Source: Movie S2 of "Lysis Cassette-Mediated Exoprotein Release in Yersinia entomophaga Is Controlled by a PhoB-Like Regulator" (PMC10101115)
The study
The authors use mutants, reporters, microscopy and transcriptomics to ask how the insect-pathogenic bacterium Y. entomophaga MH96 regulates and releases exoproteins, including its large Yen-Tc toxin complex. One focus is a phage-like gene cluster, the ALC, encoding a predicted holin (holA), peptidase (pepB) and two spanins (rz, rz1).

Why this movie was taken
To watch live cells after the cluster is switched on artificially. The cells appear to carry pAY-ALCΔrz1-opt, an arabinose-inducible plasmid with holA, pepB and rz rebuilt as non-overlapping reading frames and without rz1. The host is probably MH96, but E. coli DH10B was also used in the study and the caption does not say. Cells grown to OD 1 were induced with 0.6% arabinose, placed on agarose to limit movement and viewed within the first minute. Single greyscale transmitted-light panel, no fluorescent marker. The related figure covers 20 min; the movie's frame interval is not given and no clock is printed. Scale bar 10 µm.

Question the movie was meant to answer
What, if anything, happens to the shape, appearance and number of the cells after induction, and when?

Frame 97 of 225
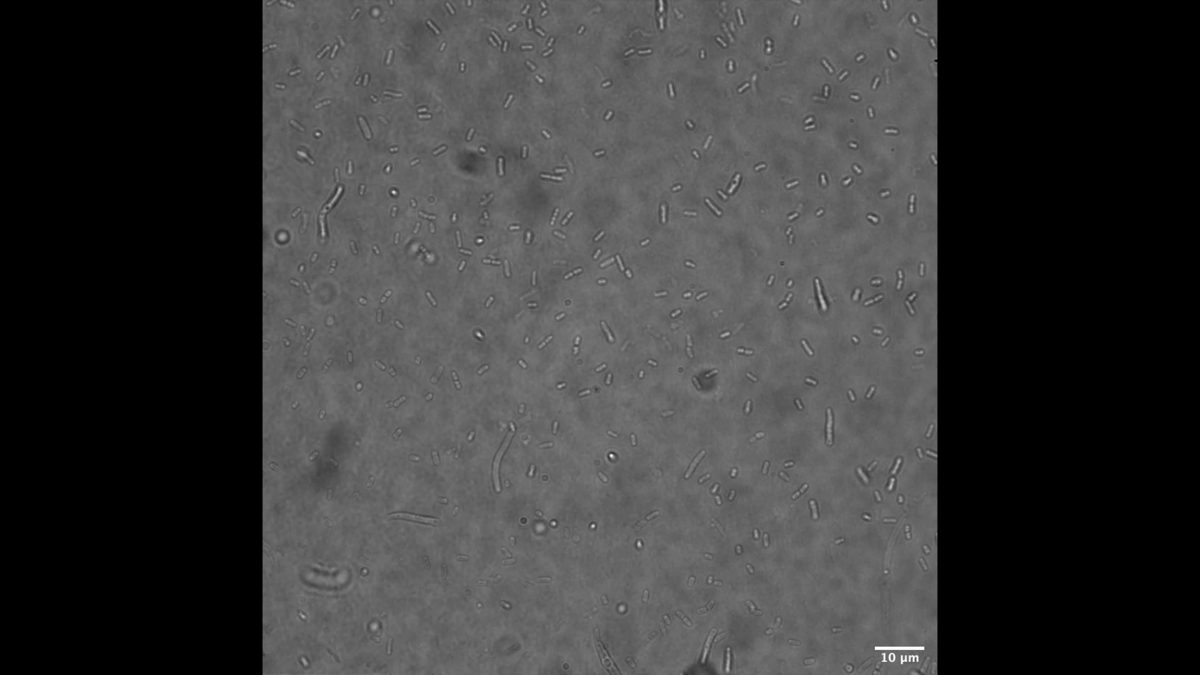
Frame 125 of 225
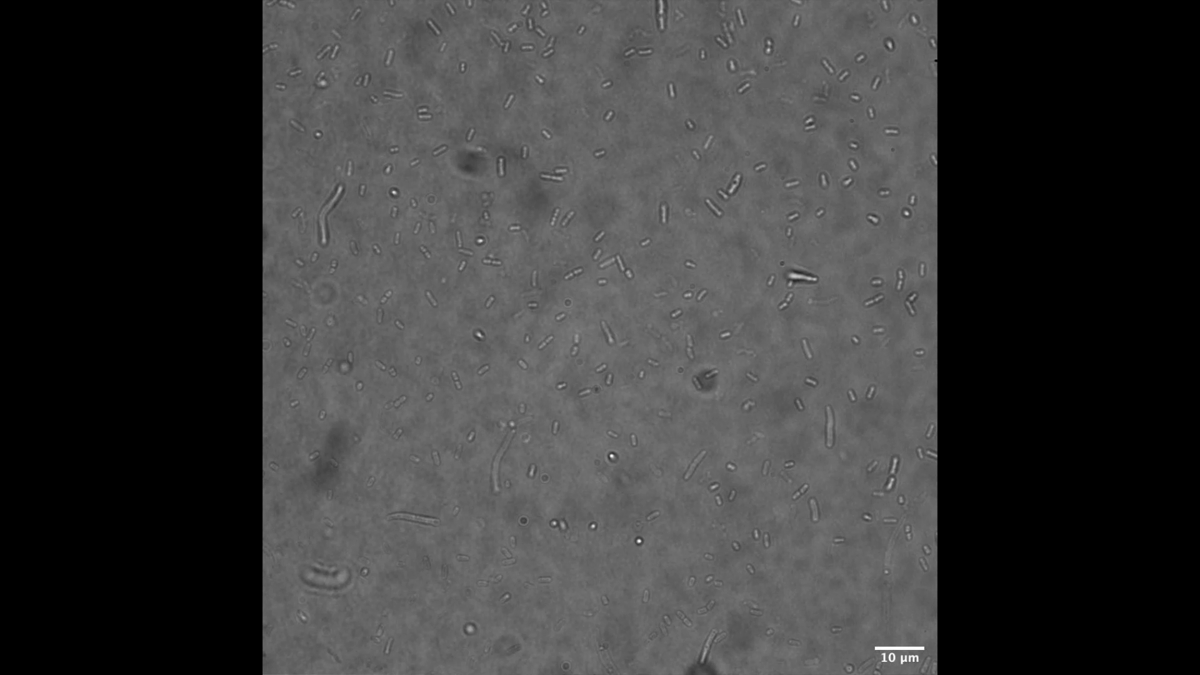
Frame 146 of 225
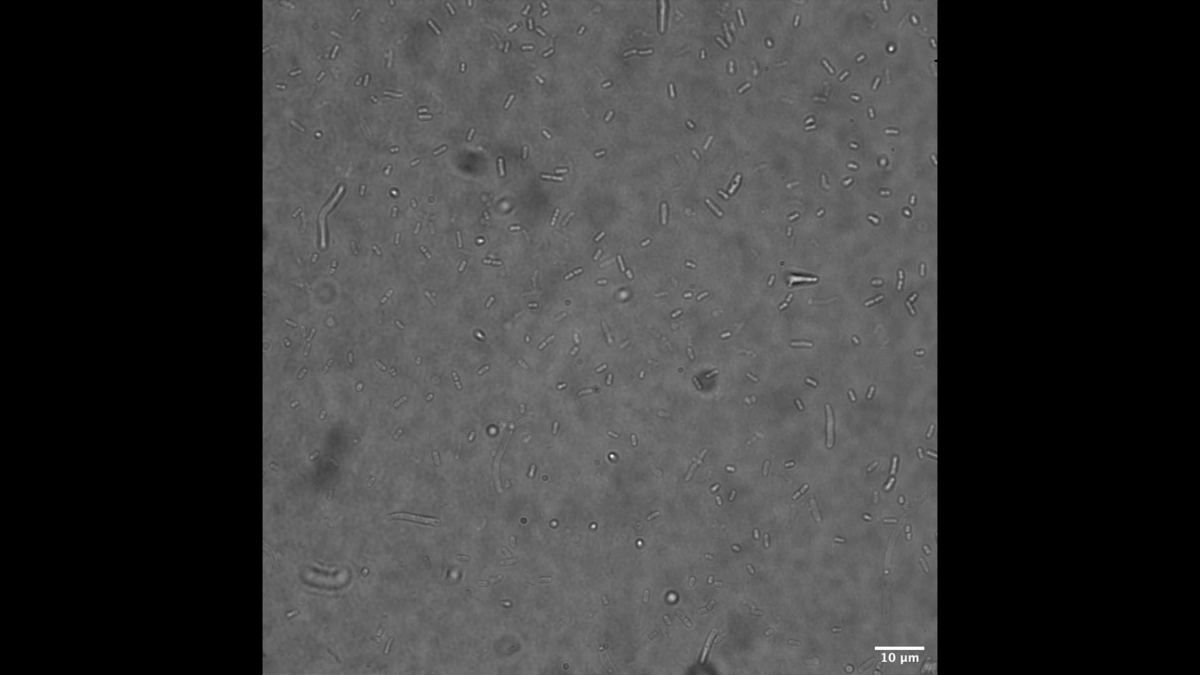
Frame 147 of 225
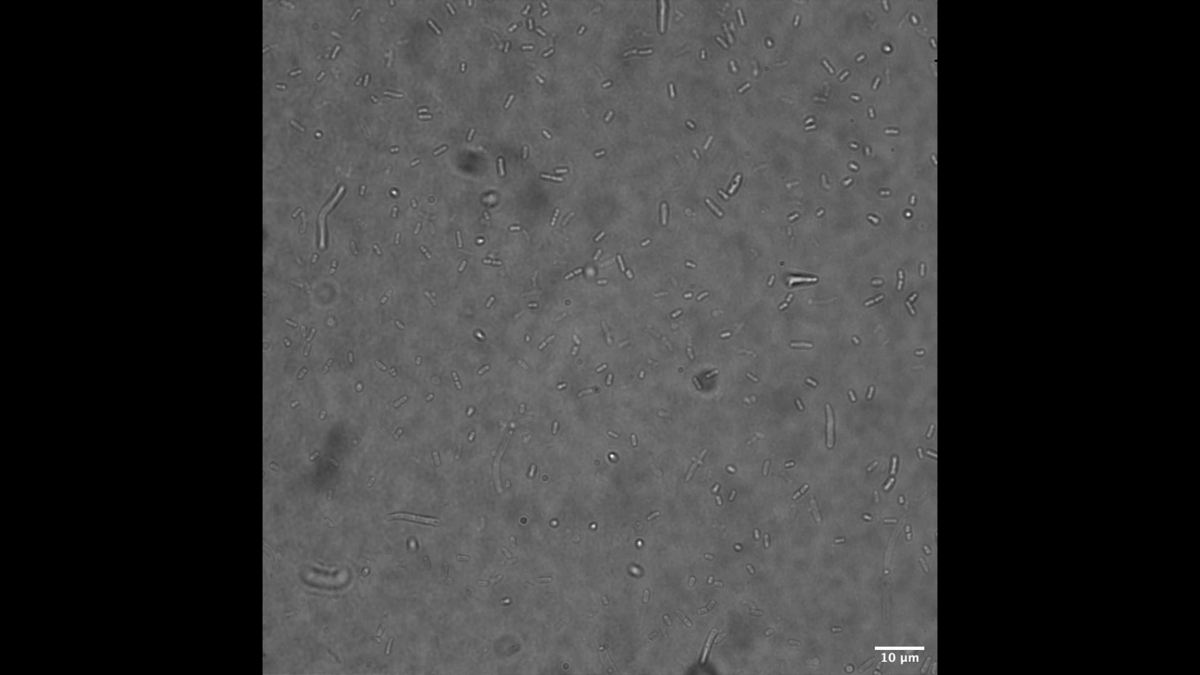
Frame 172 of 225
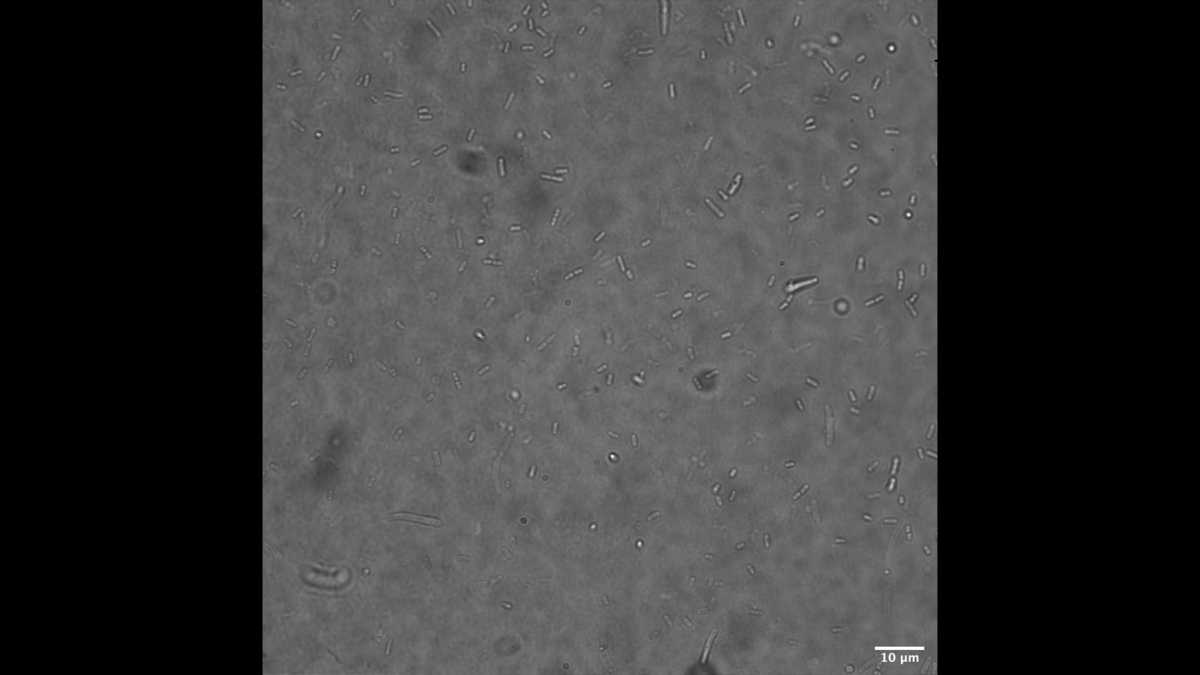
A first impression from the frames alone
Emptying comes first and rounding follows tens of frames later, sometimes ending in rupture. Several cells pale first as rods and become small thin-rimmed spheres much later. One near the centre is pale from about frame 95 and round by 156. A constricted cell in the left close-up is pale by 154 and a small ring by about 180-189. A short rod at the left, already pale, rounds over 171-189. One swollen round remnant disappears between 221 and 222. In phage systems that lack spanins, spheres are usually explained by wall cutting inside an intact outer membrane, so rounding might be expected with or before major loss of contents. Here optical density falls first. Inference: an early inner-membrane or envelope leak, then slow wall digestion in the remnant, then rupture of the last membrane. Paling could instead be dilution by water entry, so release of protein is not shown.

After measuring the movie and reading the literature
Some emptied bacteria round up minutes later
When a toxin-release lysis cassette is switched on, most measurable bacteria that later fade (76 of 90) first lengthen slightly, then lose most of their contrast while still roughly rod-shaped; only a few pale remnants (about 6-8 of 135 by eye) become whole-cell discs or rings, and one half-cell did the opposite, rounding up first and then disappearing.

Decisive tests of the mechanism - a content marker, a wall or membrane dye, a matched control - cannot be run on this movie, and the counts are against the proposed order being general.

Two settled cells do what was claimed. One near the centre fades around frames 85-105, stays a crumpled pale rod, and is a ring by 155-175; a constricted cell on the left fades around 145-165 and is a ring by about 185. The disappearing round body is real, lost between frames 221 and 222, but it rounded before that loss. Other cells make spheres while fading. By unblinded eye, about 6-8 of 135 paling objects end as whole-cell discs or rings; most stay as faint or collapsed rods.

Across the field 137 of 275 settled objects lose over half their contrast. Fading is not free of shape change: just before the abrupt drop, 76 of 90 scorable lysing cells had lengthened by over 5%, against 3 of 59 stable cells, and artificial dimming does not reproduce this. Contrast crosses its threshold first in 44 of 83, length in 19.

Is the early fading dilution? In the median, contrast times volume stays near 0.95, but size gain does not predict fading cell by cell (correlation -0.16), so dilution is plausible, not shown. The later fall to about 0.4, often steep, suggests loss of material through a local breach. Yet only 33 remnants could be sized, and their contrast times volume ranges widely (median 0.69, IQR 0.53-1.37), while 24 of 67 remnants widened by over 25%. The breach is an inference.

In Movie S1, with all four genes, few cells fade. Four of four measurable examples widen 1.22-1.64-fold with the fall, and none of three measurable ones lengthened first. It is not a matched control. The spanin argument is also weak: if the host is MH96, chromosomal Rz1 may be present (inference).

The source paper reports elongation, bulging and blebbing, and Fig. 2C shows a pale but tubular filament; Fig. 8 is a model without rounding. It does not time fading against rounding. Rod ghosts, blebs and spanin-less spheres are known for lambda; spheroplasts and ghosts are known here. What is left is a delayed ring in two cells, which a bleb could mimic.

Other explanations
1. Dilution by swelling alone: early fading fits in the median but not cell by cell (correlation -0.16); post-drop data are too variable to exclude it in every cell. ~15%.
2. Classical spanin-less course (wall cut, sphere inside intact outer membrane, later rupture): fits 549,338 and perhaps 392,372, and the 24 of 67 wider remnants partly; not the rod-shaped ghosts. ~15% as the general route. Absence of spanins is itself uncertain: if the host is MH96, its chromosome may supply Rz1, and the plasmid carries rz (inference).
3. Late rings are side or end blebs, or resealed vesicles, not whole rounded cells: seen at 387,58, 813,514, 689,213; not excluded for 667,413, whose ring sits at one end of the old rod. ~40% for the late rings.
4. Tilt, focus, drift or new arrivals: stable neighbours and fixed positions argue against this for pale rings, ~5%; bright round bodies remain ambiguous.

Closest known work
Nearest: PMC10865782 (passages opened). Lambda lysis is sudden and leaves less refractile ghosts that 'at least temporarily retain rod shape', with blebs; spanin mutants become spheres with intact outer membrane. Same: rod ghosts, blebs, both end states. Differs: E. coli; no rounding of an already emptied ghost in the passages read.
PMC10847048 (opened): same species and cassette; without Rz/Rz1 cells become spheroplasts of lower protein density 'due to increased volume' (20 of 80 altered cells). Differs: cryo-ET endpoints, both spanins deleted, RoeA and pH trigger.
PMC10847046 (opened): same species; 'ghost' intermediates before complete lysis; cells elongate and lyse. Differs: no paling-to-rounding lag in passages read.
PMC4834629, PMC8289217: abstracts only, explosive lysis and vesicles.
Left as new: a 25-55 frame delay between paling and ring in 2 cells, and the measured pre-lysis lengthening, whose existence the source already states.

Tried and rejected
Moment-based size and aspect ratio: unreliable in pale cells (ring A reads 1.7). Automated ring counting dropped; end states scored by eye, unblinded. Per-cell dilution test run and not passed (correlation -0.16). Post-drop size usable in only 33 cells. Tests that could not be run: cytoplasmic or periplasmic GFP, membrane or wall dye, empty-vector movie, true frame interval (20 min / 225 would be ~5.3 s per frame, an inference). Six searches found no report of emptied ghosts rounding later; weak evidence of absence.

